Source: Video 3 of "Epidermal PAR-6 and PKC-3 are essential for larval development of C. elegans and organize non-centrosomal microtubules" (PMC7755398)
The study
The authors use auxin-inducible protein degradation to remove the polarity proteins PAR-6, PKC-3 or PAR-3 from larval tissues, and test what each does in growth, moulting, seam-cell division, cell junctions and the cytoskeleton. The larval epidermis consists of a large syncytium, hyp7, with a row of seam cells embedded along each side.

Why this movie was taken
It shows two microtubule markers together in a living worm; the caption mentions no protein depletion. MAPH-1.1::GFP (shown white/grey) is a microtubule-binding protein tagged at its own gene, and labels microtubules. EBP-2::mKate2 (red) follows growing microtubule plus ends; the listed strain with both markers carries it on an extrachromosomal array under the ptrn-1 promoter. Larvae were paralysed with tetramisole and imaged live, apparently by spinning disk confocal. One panel; printed clock 0 to 19 s; scale bar 10 µm. Exact age and frame interval are not stated.

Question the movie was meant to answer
Where do growing microtubule ends appear and move, and how do their paths relate to the microtubules already present?

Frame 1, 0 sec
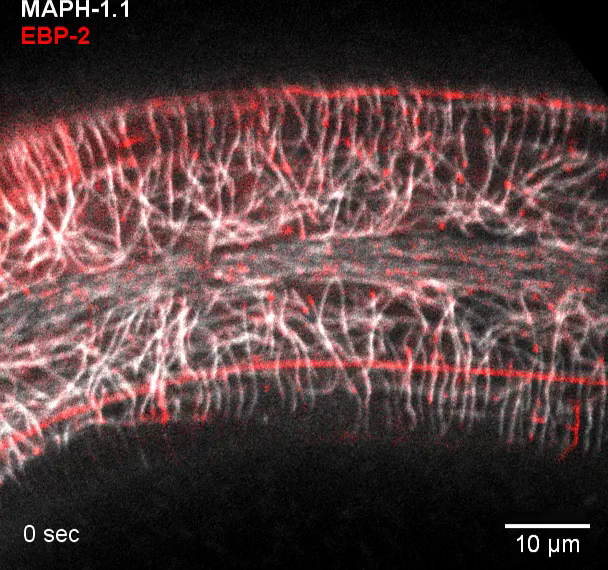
The larval epidermis holds two microtubule systems side by side: the hyp7 syncytium and, very probably, the row of seam cells embedded in it. In hyp7, MAPH-1.1 marks thick bundles that run in parallel around the body toward the dorsal and ventral sides, where in other work the epidermis thins over body-wall muscle. Nearer the seam these bundles give way to a crossing meshwork that converges in places. The band between the two hyp7 regions, which I take to be the seam, has fainter, finer microtubules lying mostly along the body axis.

Epidermal arrays like this are known to be largely non-centrosomal, held at their minus ends by factors such as PTRN-1, NOCA-1 and γ-tubulin. EBP-2 binds the newly added, GTP-rich tubulin at growing plus ends and leaves as growth stops, so each spot should report one polymerising end. Here EBP-2 spots are scattered through both regions, many on or beside existing bundles and many small ones in the seam band, so the array is probably still growing. A single frame gives neither direction nor birthplace; the coming seconds can. The continuous EBP-2 lines along the body and the branched process are probably neurites, since the ptrn-1 promoter is also active in neurons.

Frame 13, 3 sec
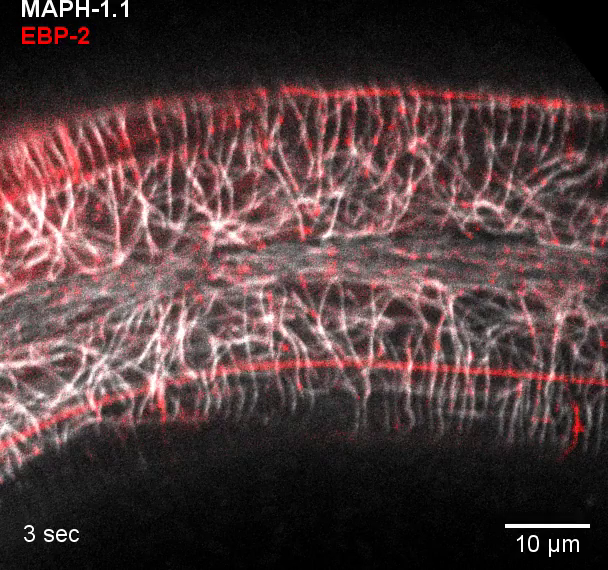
Microtubules in both epidermal regions are polymerising on a lattice that mostly holds still. Most MAPH-1.1 bundles in hyp7 and the places where they converge keep their positions for 3 s, while most EBP-2 spots have shifted, vanished or appeared elsewhere. Below the seam, two neighbouring comets move in opposite directions: one advances about 1 µm away from the seam along an oblique bundle, about 0.3 µm/s, while the other covers about 2 µm toward the seam, about 0.7 µm/s. This patch of hyp7 therefore holds microtubules of both polarities side by side. Above the seam, nearly all the comets that can be followed head toward it.

New growth is probably guided by, or bundled with, older microtubules, but one older strand shrinks. A MAPH-1.1 strand lying along the upper seam border between the feet of two bundles is complete at 1 s; its end then withdraws by nearly 2 µm by 3 s while the bundles beside it stay in place, as expected if its microtubules depolymerise.

The small seam spots also turn over, but are too dense to track. The continuous EBP-2 lines stay put, which fits neurites. One becomes sharper near the body edge, a slight local focal change there, so small changes in brightness should not be read as assembly.

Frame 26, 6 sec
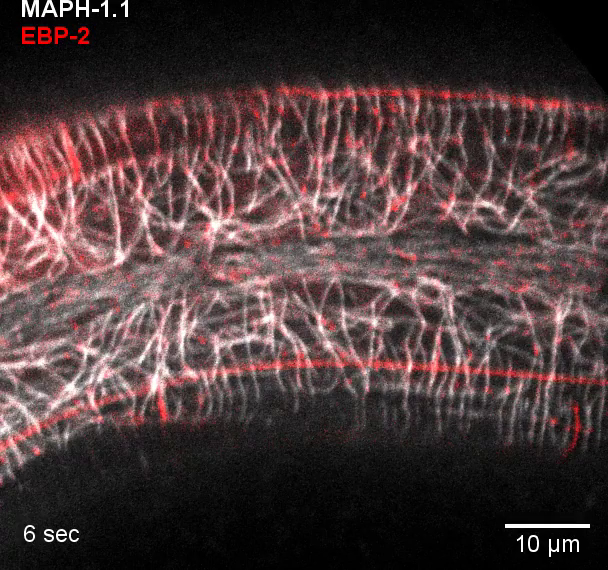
The hyp7 lattice keeps its overall layout while plus ends go on growing along it, but single bundles can shrink within seconds. In hyp7 below the seam, the EBP-2 comet on the oblique bundle noted earlier, probably the same one, now lies about 2 µm farther from the seam. Its path was not unambiguous throughout, so the implied 0.5 to 0.8 µm/s is a rough estimate. Growth along an older track still fits best. Its neighbour, growing the other way, comes up to the seam edge by 4 s and cannot be followed farther. Above the seam, most of the comets that can be followed again run toward it.

The loss along the upper border spreads. The thick MAPH-1.1 bundle whose foot joined the withdrawn border strand now loses that foot too: its MAPH-1.1 signal there falls by about a third between 3 and 6 s, leaving finer strands. Depolymerisation from the border end is the simplest reading, since nearby bundles stay sharp, although microtubules could also have slid apart.

In the seam, several EBP-2 spots are drawn out along the body axis, as expected if ends grow along the fine longitudinal microtubules. Their direction remains unresolved, and no single origin of new ends stands out, which fits a non-centrosomal array.

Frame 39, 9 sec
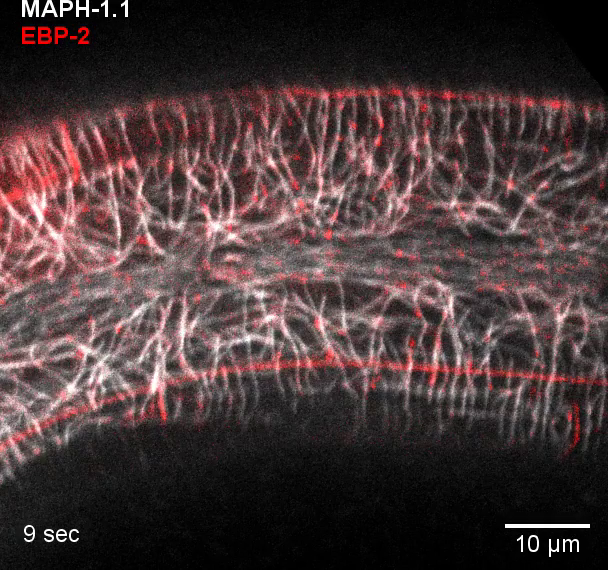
The hyp7 array is being remodelled by bending and local loss of microtubules as well as by growth at plus ends. Below the seam, a ring of MAPH-1.1 bundles at the border, present since the first second, changes shape: broad and oval at 6 s, it is smaller and rounder by 9 s. Microtubules growing against an obstacle, or motors pushing them, could bend bundles like this. On the opposite side, the bundle that lost its foot at the seam border now fades along its remaining length too, perhaps through further depolymerisation or splaying. The main convergence point persists.

One growing end follows the border itself: above the seam, an EBP-2 comet runs about 2 µm along the MAPH-1.1 strand parallel to the seam between 6 and 9 s, about 0.65 µm/s. EBP-2 also appears or brightens at several sites beside this border; one patch shows at 7 s and is gone by 8 s, while another site remains labelled at 9 s. Growing ends therefore reach or start near the border as well as grow along it, but births and stops cannot be told apart at most sites. The comet I followed below the seam can no longer be matched to one spot with confidence. Seam microtubules remain longitudinal, with changing EBP-2 spots.

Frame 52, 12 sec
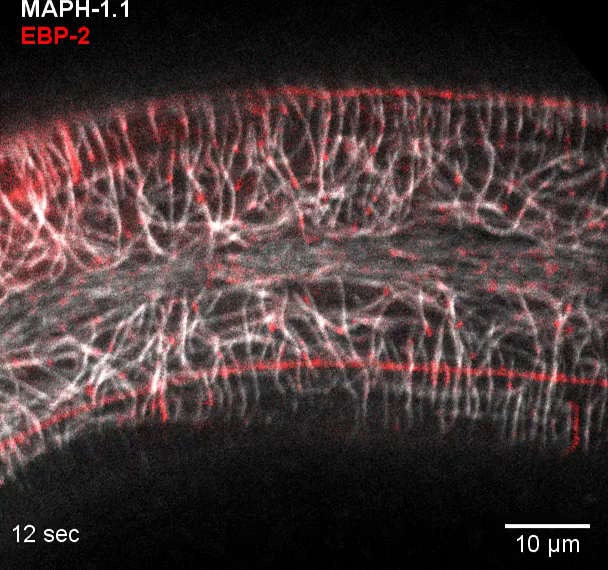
Plus ends in hyp7 keep growing along existing bundles in both directions, and some now reach the seam border. Below the seam, two EBP-2 comets leave the same bundle crossing. From 10 to 12 s one moves away from the seam along a MAPH-1.1 strand, covering about 1.9 µm, roughly 0.9 µm/s. Over the same 2 s the other moves about 2.4 µm toward the seam along the oblique bundle, so microtubules of opposite polarity lie together here too.

Across the seam, EBP-2 marks the border end of a strand at 10 s. By 11 s the spot has shifted sideways along the border, and by 12 s it is a hooked streak: this growing end has probably turned from its incoming strand onto the border instead of stopping there. A neighbouring EBP-2 spot at the border fades by 11 s, so growth there probably paused or ended. These ends may be meeting the seam-hyp7 junctions, which this movie does not label.

The ring noted at 9 s has opened by 12 s as its sides part, which suggests that these bundles bend or slide. In the seam, one elongated EBP-2 signal stays almost in place, so not every spot there is visibly advancing; successive ends at one site could look similar.

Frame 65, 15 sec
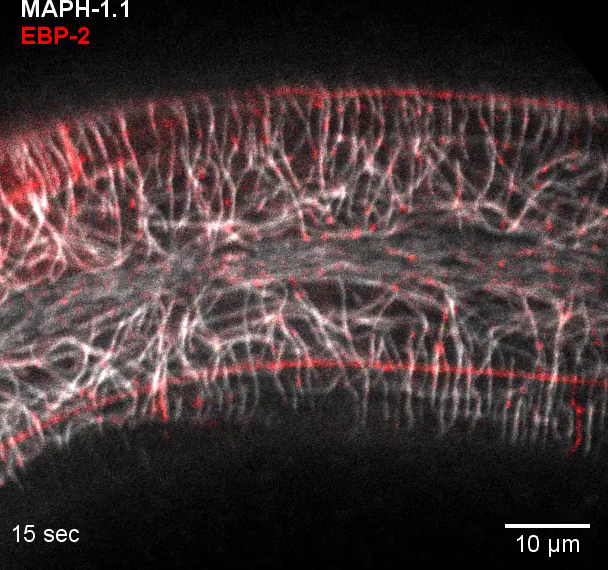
Growing plus ends in hyp7 approach the seam from both sides, and above it they now do so almost exclusively: between 12 and 15 s every comet there with a clear direction across the body runs toward the seam. One follows the straight MAPH-1.1 strand whose end was marked at 12 s, covering about 1.6 µm and reaching the border by 14 s, roughly 0.6 to 0.9 µm/s, so successive ends use the same track. Below the seam, the comet that left the bundle crossing continues obliquely for about 2 µm to the seam edge by 15 s, while the other end from that crossing moved away. Polarity is mixed below the seam and strongly biased above it.

At the upper border, the end that hooked at 12 s carries on along the border, more than 1 µm farther by 15 s, about 0.4 µm/s, into the stretch left empty by the strand lost in the first seconds. By 14 to 15 s it is one of a row of EBP-2 spots along the MAPH-1.1 strand parallel to the seam. At least one end therefore probably turned and grew along the border; others in the row could be local new starts. The nearby convergence point keeps nearly all its brightness, and the elongated seam signal still barely advances.

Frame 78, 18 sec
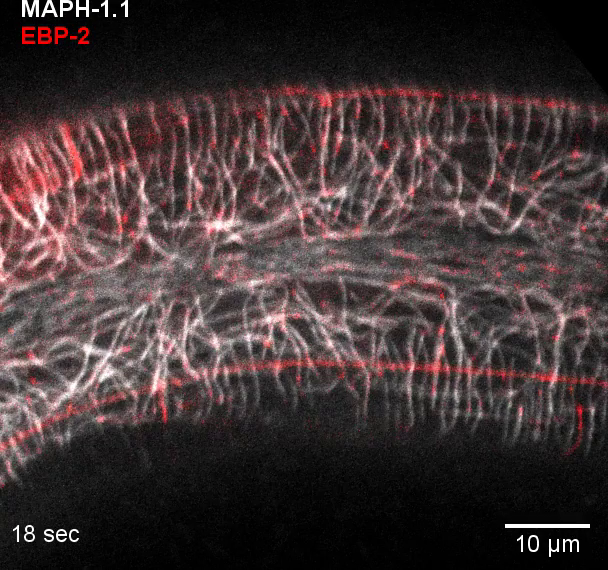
Both borders of the seam now carry EBP-2 alongside MAPH-1.1 strands that run parallel to them, which strengthens the idea that some hyp7 microtubules bend and grow along the border instead of stopping there. At the upper border, the row of discrete EBP-2 spots gives way to a more continuous MAPH-1.1 strand joined to the hooked foot of the incoming one. MAPH-1.1 signal in this stretch, which emptied in the first 3 s, rises by about a quarter from 15 to 18 s, after the turning end passed through. Polymerisation probably refilled the path, although sliding of older microtubules could contribute. Farther along, another bundle changes from a sharp bend to a smooth U at the border.

In upper hyp7, the comets that can be followed run almost all toward the seam, as before. Below the seam, EBP-2 brightens by 17 s near a bundle crossing, where new starts and arriving ends look alike.

The upper convergence point stays bright and compact, so ends coming and going around it do not dissolve it. Seam signals remain longitudinal, without resolved direction.

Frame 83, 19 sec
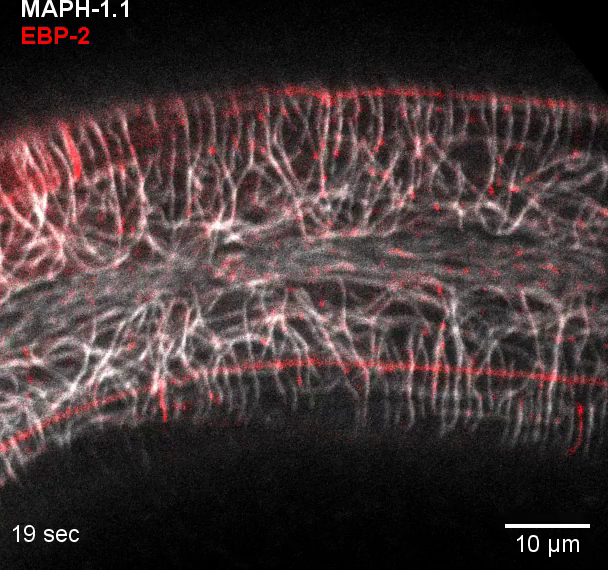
The hyp7 array is still turning over at its plus ends as the recording closes, while its bundles hold the overall layout and some change shape. EBP-2 spots appear or brighten on strands in upper hyp7 and in a gap between bundles below the seam, whereas a short streak there largely disappears. With one step of about a second, I cannot separate new starts from ends that arrived along the strand or came into focus.

The U-shaped bundle at the upper border is more angular again, so its smoothing at 18 s was not lasting; reversible bending or sliding fits better than stable rebuilding. The convergence point remains, and in the seam the elongated EBP-2 signal again barely moves; EBP-2 has marked this site since the first second, so it is not one passing comet.

Overall, directed hyp7 ends grew at about 0.6 µm/s, faster than the 0.26 to 0.35 µm/s reported for adult epidermis [PMC5053806]. They lay on MAPH-1.1 strands more often than chance would give. About six in seven ran toward the seam above it, while below it both directions were common. No single origin emerged, consistent with a non-centrosomal array; seam polarity remains unresolved.

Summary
The larval epidermis maintains its microtubule arrays while individual microtubules keep growing and shrinking. In hyp7, MAPH-1.1 bundles run in parallel around the body and become a crossing meshwork near the seam. In the band that is very probably the seam, finer microtubules follow the body axis. This overall layout lasts from 0 to 19 s, but EBP-2 spots change position or turn over within seconds, so plus ends are polymerising throughout.

Directed hyp7 comets grew at about 0.6 µm/s, the fastest near 1 µm/s. Published speeds in adult epidermis are 0.26 to 0.35 µm/s [PMC5053806]; age or conditions might explain the difference. One stretch of the upper seam border shows a cycle of loss and regrowth. A MAPH-1.1 strand there withdraws between 1 and 3 s, and the bundle joined to it loses its foot by 6 s. From 10 s an EBP-2 comet reaches the border on another strand, appears to turn, and moves along the empty stretch; MAPH-1.1 refills it by 17 to 18 s. Elsewhere bundles bend: a ring of bundles present from the start opens by 12 s. Hyp7 can thus rearrange locally without losing its general order.

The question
The movie answers this partly. Growing ends appear scattered through hyp7 and the seam, without one visible origin, which fits a non-centrosomal array. Hyp7 comets lie on resolved MAPH-1.1 strands in a little over half of positions, against somewhat under 40% for neighbouring positions. The strands were usually there before the comet arrived, so growth favours existing tracks without being confined to them. Direction differs between the two sides: above the seam about six in seven directed comets run toward it throughout, while below it both directions are common and opposite comets pass along neighbouring or shared bundles (0–4 s, 10–12 s). Birthplaces stay unclear, because new starts, arriving ends and ends coming into focus look alike. Seam signals lie along the body axis, but their direction is unresolved.

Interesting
First, hyp7 ends can probably turn at the seam border and rebuild a strand parallel to it (10–18 s). Junctions or cortical proteins could capture or deflect them. Confidence is moderate: one end can be followed through the turn, but local starts may contribute. Faster volumetric imaging with a junction marker, with and without junction depletion, would test this.

Second, growth above the seam is biased toward it. In adult dorsal and ventral epidermis comets run equally both ways [PMC5053806]. Minus ends held farther from the seam on this side could explain the bias, but it may be specific to this worm, region or age. I am fairly confident of the bias here and unsure of its generality. Tracking both sides in many larvae, with a minus-end marker such as PTRN-1, would test it.

Third, one elongated seam EBP-2 signal stays at nearly the same site from 0 to 19 s. It could be successive growth at one site, slow growth or non-tip binding. Confidence in the cause is low. Sub-second imaging, photobleaching and EBP-2 tagged at its own gene could distinguish these.

